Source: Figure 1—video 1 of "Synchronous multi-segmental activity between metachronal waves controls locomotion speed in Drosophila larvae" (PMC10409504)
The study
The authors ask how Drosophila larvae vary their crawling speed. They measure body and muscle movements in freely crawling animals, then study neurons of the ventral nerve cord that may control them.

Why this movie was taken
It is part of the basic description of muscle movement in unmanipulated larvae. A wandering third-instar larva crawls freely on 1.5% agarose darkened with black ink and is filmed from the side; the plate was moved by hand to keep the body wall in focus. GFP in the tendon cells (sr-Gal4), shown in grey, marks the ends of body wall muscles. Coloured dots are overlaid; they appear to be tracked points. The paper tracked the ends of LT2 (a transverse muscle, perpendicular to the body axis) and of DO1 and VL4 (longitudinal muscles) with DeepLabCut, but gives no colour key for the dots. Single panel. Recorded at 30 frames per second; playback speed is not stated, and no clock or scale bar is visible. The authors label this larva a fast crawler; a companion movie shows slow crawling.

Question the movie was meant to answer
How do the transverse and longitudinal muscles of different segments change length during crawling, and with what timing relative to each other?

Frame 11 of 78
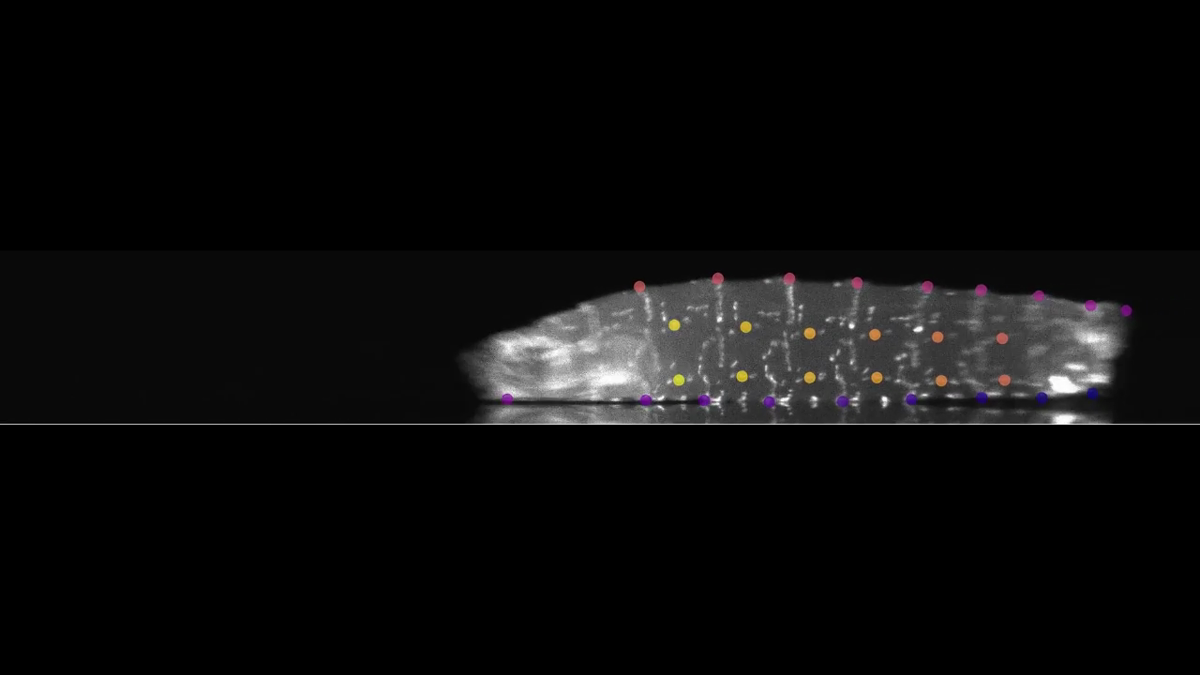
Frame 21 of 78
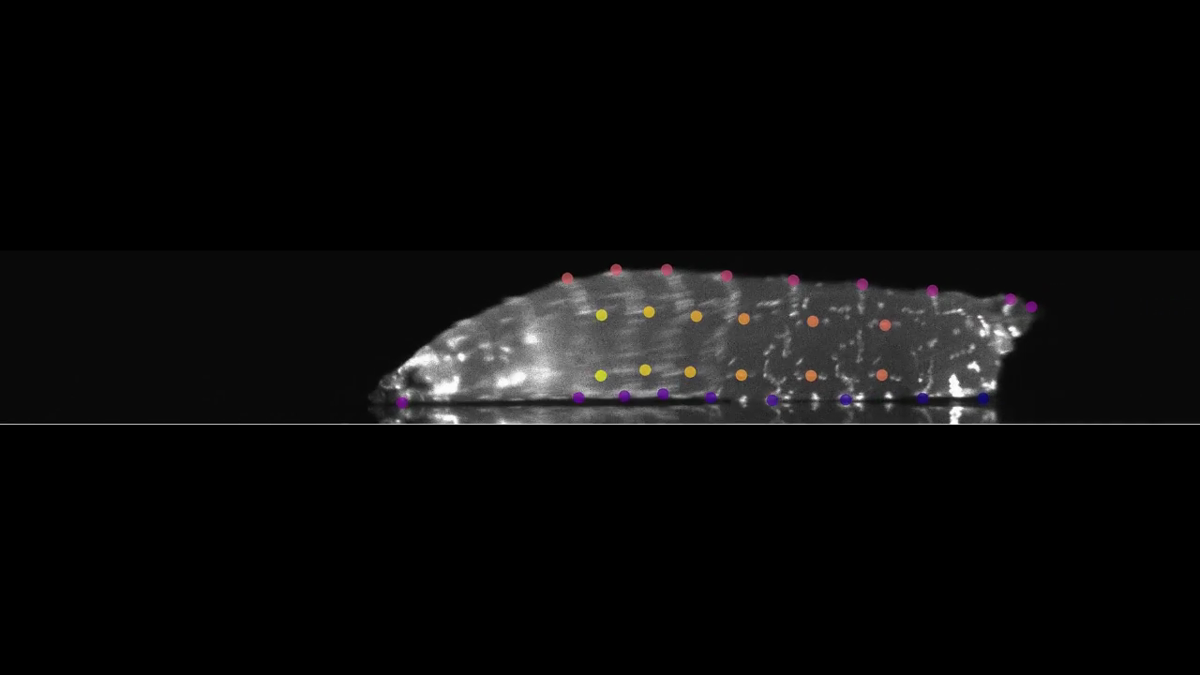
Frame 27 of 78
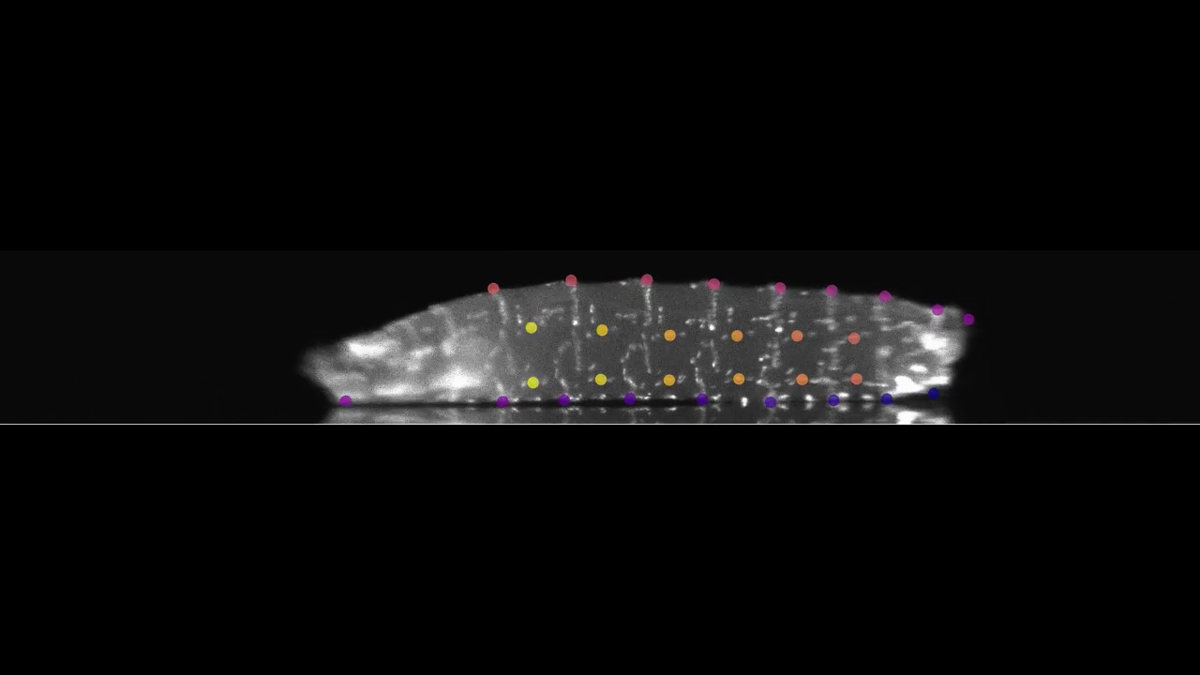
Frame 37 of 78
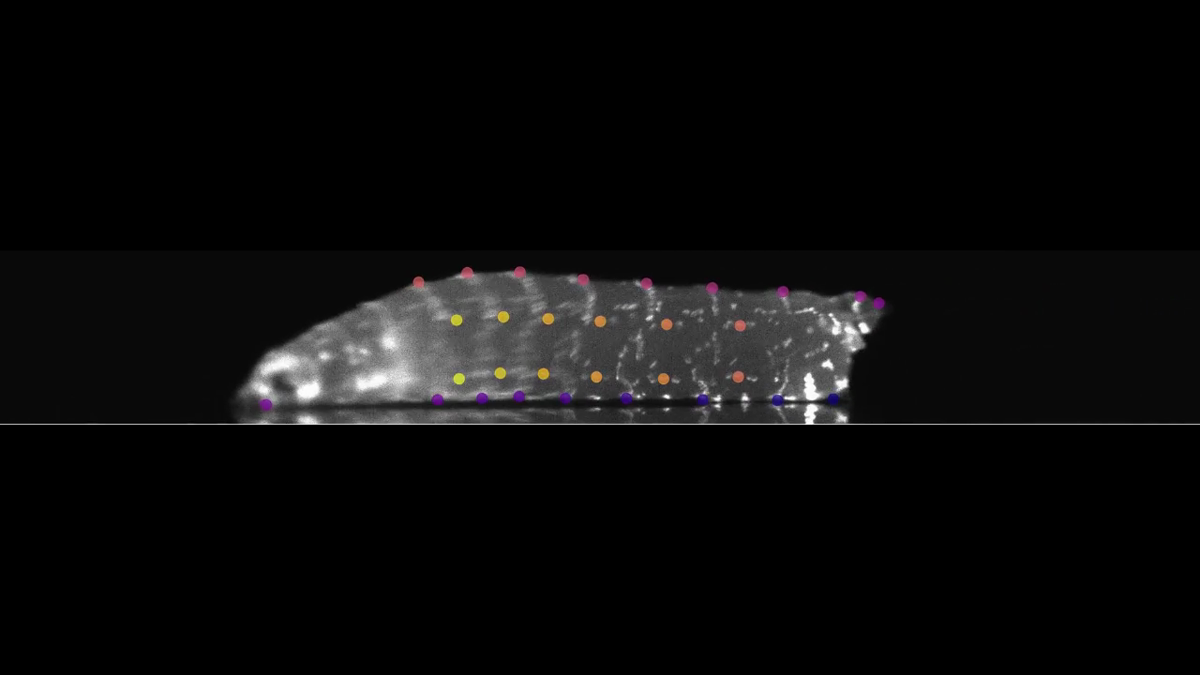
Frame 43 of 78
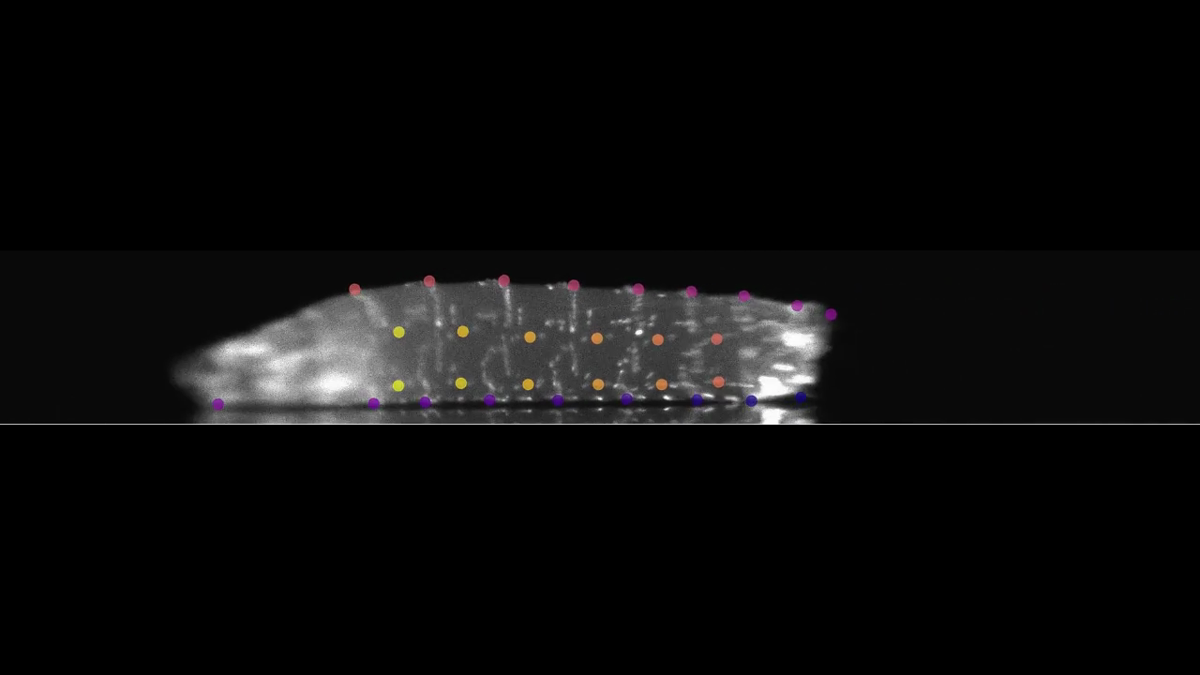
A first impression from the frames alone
Transverse muscles shorten almost together in many segments, between one travelling longitudinal wave and the next. Seen: longitudinal spans shorten one after another from tail to head, about two frames per segment. The presumed LT2 spans instead narrow together in frames 4-11, 21-27, 37-43, 55-60 and 70-75, from about 35-37 to 26-30 sheet pixels in the middle and rear pairs, then reopen broadly. This repeats at every handover between waves. Inference: a body-wide transverse phase sits inside an otherwise segment-by-segment gait, so a command spanning many segments may run beside the wave generator. It could act as a resetting or bridging step that sets the interval between waves. Length alone does not show activation.

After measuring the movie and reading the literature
Transverse muscles shorten together between crawling waves
As a fly larva crawls, its longitudinal muscles shorten one segment after another, but the muscles running up its sides shorten nearly together around the gap between waves; this is real in both movies, and it is the source paper's own headline result.

A larva crawls by sending a wave of longitudinal muscle shortening from tail to head. The first reader saw that the flank muscles shorten almost together near the handover between waves. I measured every overlaid dot to test this.

The observation holds. Across both larvae, the delay between neighbouring flank spans (pairs 2-6) was under half a frame per segment in 8 of 8 narrowings and 7 of 7 reopenings. The same method found 1.2-2.35 frames per segment for ventral longitudinal spans in 14 of 15 events, so it can see a travelling wave. It is not perfect synchrony: 6 of 8 narrowings run slightly tail first, and single events spread up to about 3 frames. The front pair also narrows less in the fast larva. Nor is narrowing confined to the gap: it is half complete while the front longitudinal spans are still short, and outlasts the next tail contraction's start.

Whether these narrowings are active is not shown by length alone. The fast movie cannot separate activity from passive flattening, since flank length follows mid-body shortening closely. The slow movie helps: in 3 of 3 interwave stretches, all flank spans shorten another 9-19% while the front and middle ventral spans stay within 4%. The marked tendon rows visibly approach each other. Rear longitudinal spans do shorten then, so a mechanical contribution remains possible, especially at the rear.

The paper was then read, and this is its central result. It states that LT2 contracts synchronously across A2-A7, citing these videos and noting the contrast with an earlier report, and plots it for two larvae in Fig 1K and for 8 larvae and 28 strides in the supplement. It also did most of the proposed follow-up. A31c and A26f are active synchronously across segments, and manipulating them changes LT2 length. A26f manipulation changes interwave duration both ways, as does A31c activation. Not everything fits: A31c inhibition left interwave duration unchanged against controls, and A26f activation also affected wave duration, stride length and VL length. LT calcium during crawling was not found in what I read.

The nearest other papers opened describe transverse muscles following longitudinal ones within each segment, with phase kept between segments. The synchrony was therefore new when published, but nothing in this finding is new beyond the source. The small residual lag and weaker front pair rest on two larvae. The finding is real and sensibly interpreted, but already in the paper, so interest is low.

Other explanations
1) Passive narrowing from body pressure or neighbouring shortening: about 0.12 as main cause, likely a contributor. For: in the fast larva LT of pairs 2-6 correlates -0.88 to -0.94 with one mid-body ventral span, V3; LT correlates 0.68-0.85 (fast) and 0.91-0.96 (slow) with body height; rear longitudinal spans shorten in the slow stretches. Against: height falls 10-14% where LT falls 15-27% (fast) and 38-44% (slow), and 3 of 3 slow stretches separate LT from V1-V5. The fast movie alone cannot exclude it.
2) Tracking or overlay artefact: about 0.02. Dots were not independently redrawn on both movies. Against: slow-movie dots lie on the tendon rows, and the same method finds the travelling longitudinal wave.
3) Defocus or body roll from hand-moved filming: about 0.01. Against: locked to gait in every cycle.

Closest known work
PMC10409504 (source, opened): same observation, same interpretation, and most of the proposed tests done; nothing in the finding is left as new.
PMC6572865 (opened, passages): transverse muscles contract after longitudinal ones in each segment with phase kept between segments, via feedback between neighbouring segments. Differs: a travelling transverse phase.
PMC6994239 (opened, passages): muscle calcium shows transverse muscles late; A26f listed among LT premotor neurons; warns that contraction can be passive. Differs: no body-wide synchrony in the passages read.
PMC4637366 (not opened, abstract opening only): fictive motor patterns in the isolated cord; a lead.

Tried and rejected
Whole-trace cross-correlation of longitudinal spans in the fast movie slipped by one gait period (-7 to -12 frames), so half-crossing times were used. The first ventral relaxation slope (-1.83) and the pair 1 crossing at frame 33.4 in fast narrowing 3 are event or threshold mismatches; slopes quoted use pairs 2-6. With pair 1 included, LT slopes run -0.69 (that mismatch) to 0.54. Passive coupling as the sole cause, frozen frames and tracking noise were tested and found insufficient.

